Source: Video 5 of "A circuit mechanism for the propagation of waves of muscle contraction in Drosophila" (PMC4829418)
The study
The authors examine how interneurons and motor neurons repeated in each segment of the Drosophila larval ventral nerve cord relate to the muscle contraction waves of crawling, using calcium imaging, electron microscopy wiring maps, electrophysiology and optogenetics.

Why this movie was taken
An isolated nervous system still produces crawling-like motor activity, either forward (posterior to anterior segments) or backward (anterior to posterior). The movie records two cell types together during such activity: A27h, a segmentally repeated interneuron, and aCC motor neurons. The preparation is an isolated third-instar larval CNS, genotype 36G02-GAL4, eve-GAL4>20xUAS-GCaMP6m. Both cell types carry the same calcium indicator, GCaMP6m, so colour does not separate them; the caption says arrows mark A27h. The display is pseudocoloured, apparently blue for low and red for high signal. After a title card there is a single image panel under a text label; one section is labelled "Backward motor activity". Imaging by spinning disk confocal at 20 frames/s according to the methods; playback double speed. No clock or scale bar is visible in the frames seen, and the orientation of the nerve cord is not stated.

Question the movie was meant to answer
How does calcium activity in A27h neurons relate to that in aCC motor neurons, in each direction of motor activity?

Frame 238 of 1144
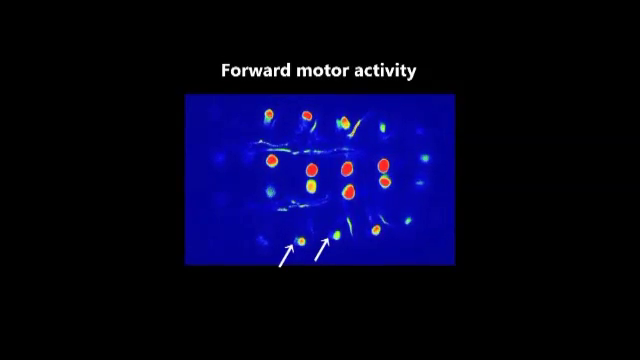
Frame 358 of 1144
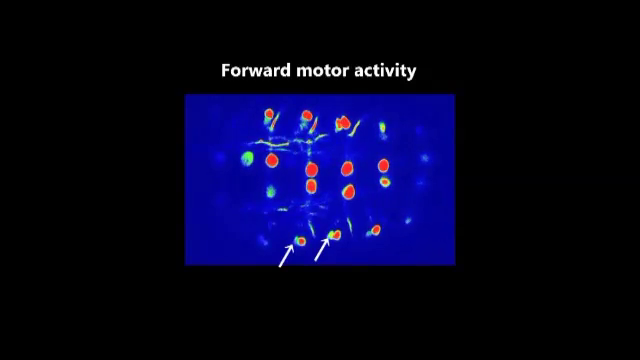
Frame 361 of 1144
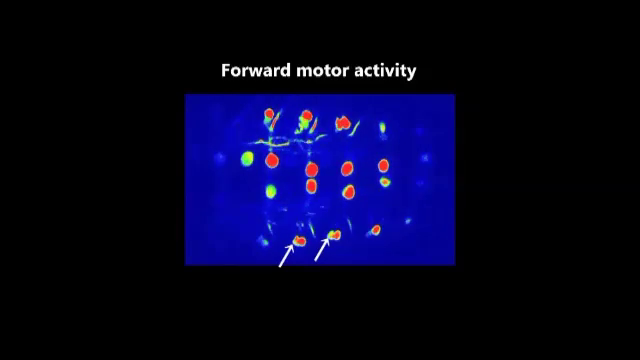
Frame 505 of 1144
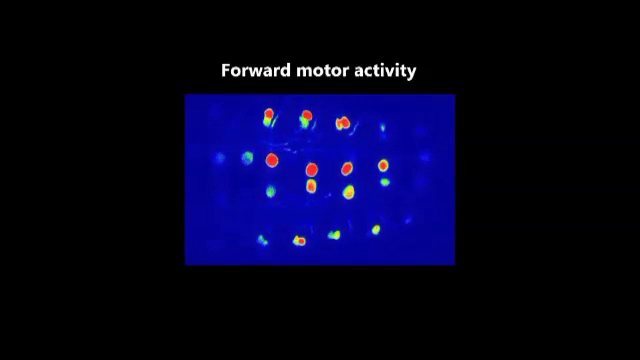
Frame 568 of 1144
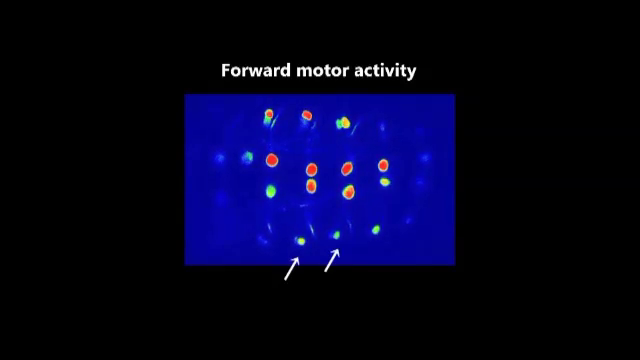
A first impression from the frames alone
The forward rhythm seems to keep time through a failed wave, like a non-resetting deletion. Seen: the notes put recruitment onsets near frames 115, 226 (stalled), 335 and 450, so intervals are about 111, 109 and 115. The stalled attempt fills one slot, and the next full wave is neither early nor delayed. The next slot would fall near 560, and the anterior-only step at about 553 comes close to it. Established: in other rhythmic motor systems, a missed burst that does not reset the rhythm is used to argue that timing is generated separately from the stage that failed. Inference: in the isolated cord, a posterior or distributed clock may start attempts at fixed intervals, while a separate step that includes A27h decides whether an attempt travels. The notes discuss the stall but not its timing. There is only one failure and four onsets.

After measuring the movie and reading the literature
A stalled wave does not prove a clock
In an isolated fly larva nerve cord one forward wave died partway and the next began about one usual interval later, but a single failure fits both a clock that ignores failures and one that restarts at each attempt, and a published study of 31 failures found restarting.

The test that would settle this, the timing of the next onset after many failed waves, cannot be run here. The movie holds one failure among four posterior-led onsets, and the two other movies opened hold no usable one.

A forward wave passes from tail to head through repeated segments. Here one attempt fires its posterior lateral cell fully, the next cell at about half size and the third not at all; both A27h cells measured ahead stay silent. Onsets in that posterior cell fall at 128, 237, 342 and 456. The evenness holds in four of four posterior regions at four thresholds (CV 0.013-0.062), and the interval after the stall is 0.90-1.09 of the one before. The first reader's timing is therefore right.

The inference to a separate clock is not. If a stalled attempt restarts the cycle, the next onset also comes one interval later. The same numbers serve both accounts.

Other measurements point in different directions. Against a quiet, uninterrupted beat, medial cells peak near 287, dip near 302 and recover by 327, in eight of eight medial regions at x312-425 and two of two axon regions. But most lateral posterior cells do not join, so this is not shown to be another attempt. Figure 6B1 appears to continue this recording; its next full wave comes near frame 680, 19 frames before two mean periods have passed. But that is also two periods of 99.5 frames, so the test is weak. For the clock, the full-wave gap across the stall is 1.95 mean periods, and medial posterior cells peak again at 541, about on time.

The literature has run the proper test. PMC12088524 used failed forward waves in the isolated cord as spontaneous deletions and found the next A8 cycle shortened in 31 sequences: the rhythm resets. This one case does not clearly show that shortening, which I count against my own preferred account. Failed waves are a standard pattern of the preparation (PMC9018013), and forward cycles vary widely (PMC4637366).

Seen: one stall, even posterior onsets, extra medial activity, silent A27h ahead. Untested: what causes the stall, whether A27h gates it, and what sets the interval. Commitment: an ordinary aborted wave whose attempt counts as a cycle, about 75%; coincidence in an irregular rhythm, about 12%; a non-resetting clock, about 10%. All statements concern this one recording. What is left as new is a single example with A27h recorded.

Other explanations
1. Separate clock, non-resetting deletion (first reader). For: 4 of 4 posterior regions keep near-even onsets through the stall; A27h wave-to-wave gap 213 frames is 1.95 mean periods; medial posterior cells peak again at 541. Against: 1 failure; same timing expected if the stall restarts the cycle; gap is 1.82 of the following wave gap; next wave in Figure 6B1 19 frames early (weak); 31 published deletions reset. About 10%.

2. Coincidence in an irregular rhythm. For: intervals elsewhere CV about 0.2 (Video 1) and 8.1 +/- 2.8 s (PMC4637366). Against: small residuals here (at most 3.5 frames). About 12%.

3. Artefact (movement, focus, splice). Against: no frame shift, flat background, no jump inside the section, figure traces agree. Under 3%.

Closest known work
Nearest, opened: PMC12088524. Isolated larval cord; failed forward waves within bouts used as spontaneous deletions; next A8 cycle shortened, n = 31 sequences, so the rhythm is RESET. Same question and logic, opposite answer to the first reader's. Differs: A8 population traces and no A27h recording. Left as new: one example with A27h recorded, and no clear shortening in it.

PMC9018013 (opened): posterior bursts or 'aborted waves' are a standard pattern of the isolated cord.
PMC4637366 (opened): forward cycle 8.1 +/- 2.8 s (here about 7.0 s by Figure 6's scale bar); initiation distributed over segments.
PMC6477610 (abstract only): resetting and non-resetting deletions in a rat model. PMC3616270 (abstract only): chain model.

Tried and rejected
My earlier reading that this movie itself leans towards reset: withdrawn, because the next interval is not clearly shortened and the 287 event lacks lateral-cell recruitment. The 1.82 ratio as evidence against a clock: weakened, since it is 1.95 against the mean period. The 553 step as a fifth tick: not posterior lateral, but medial posterior cells do peak at 541. Phase test in Videos 1 and 2 and the backward section: no usable failures. Hue-only intensity: saturated, replaced by position along the colour map.

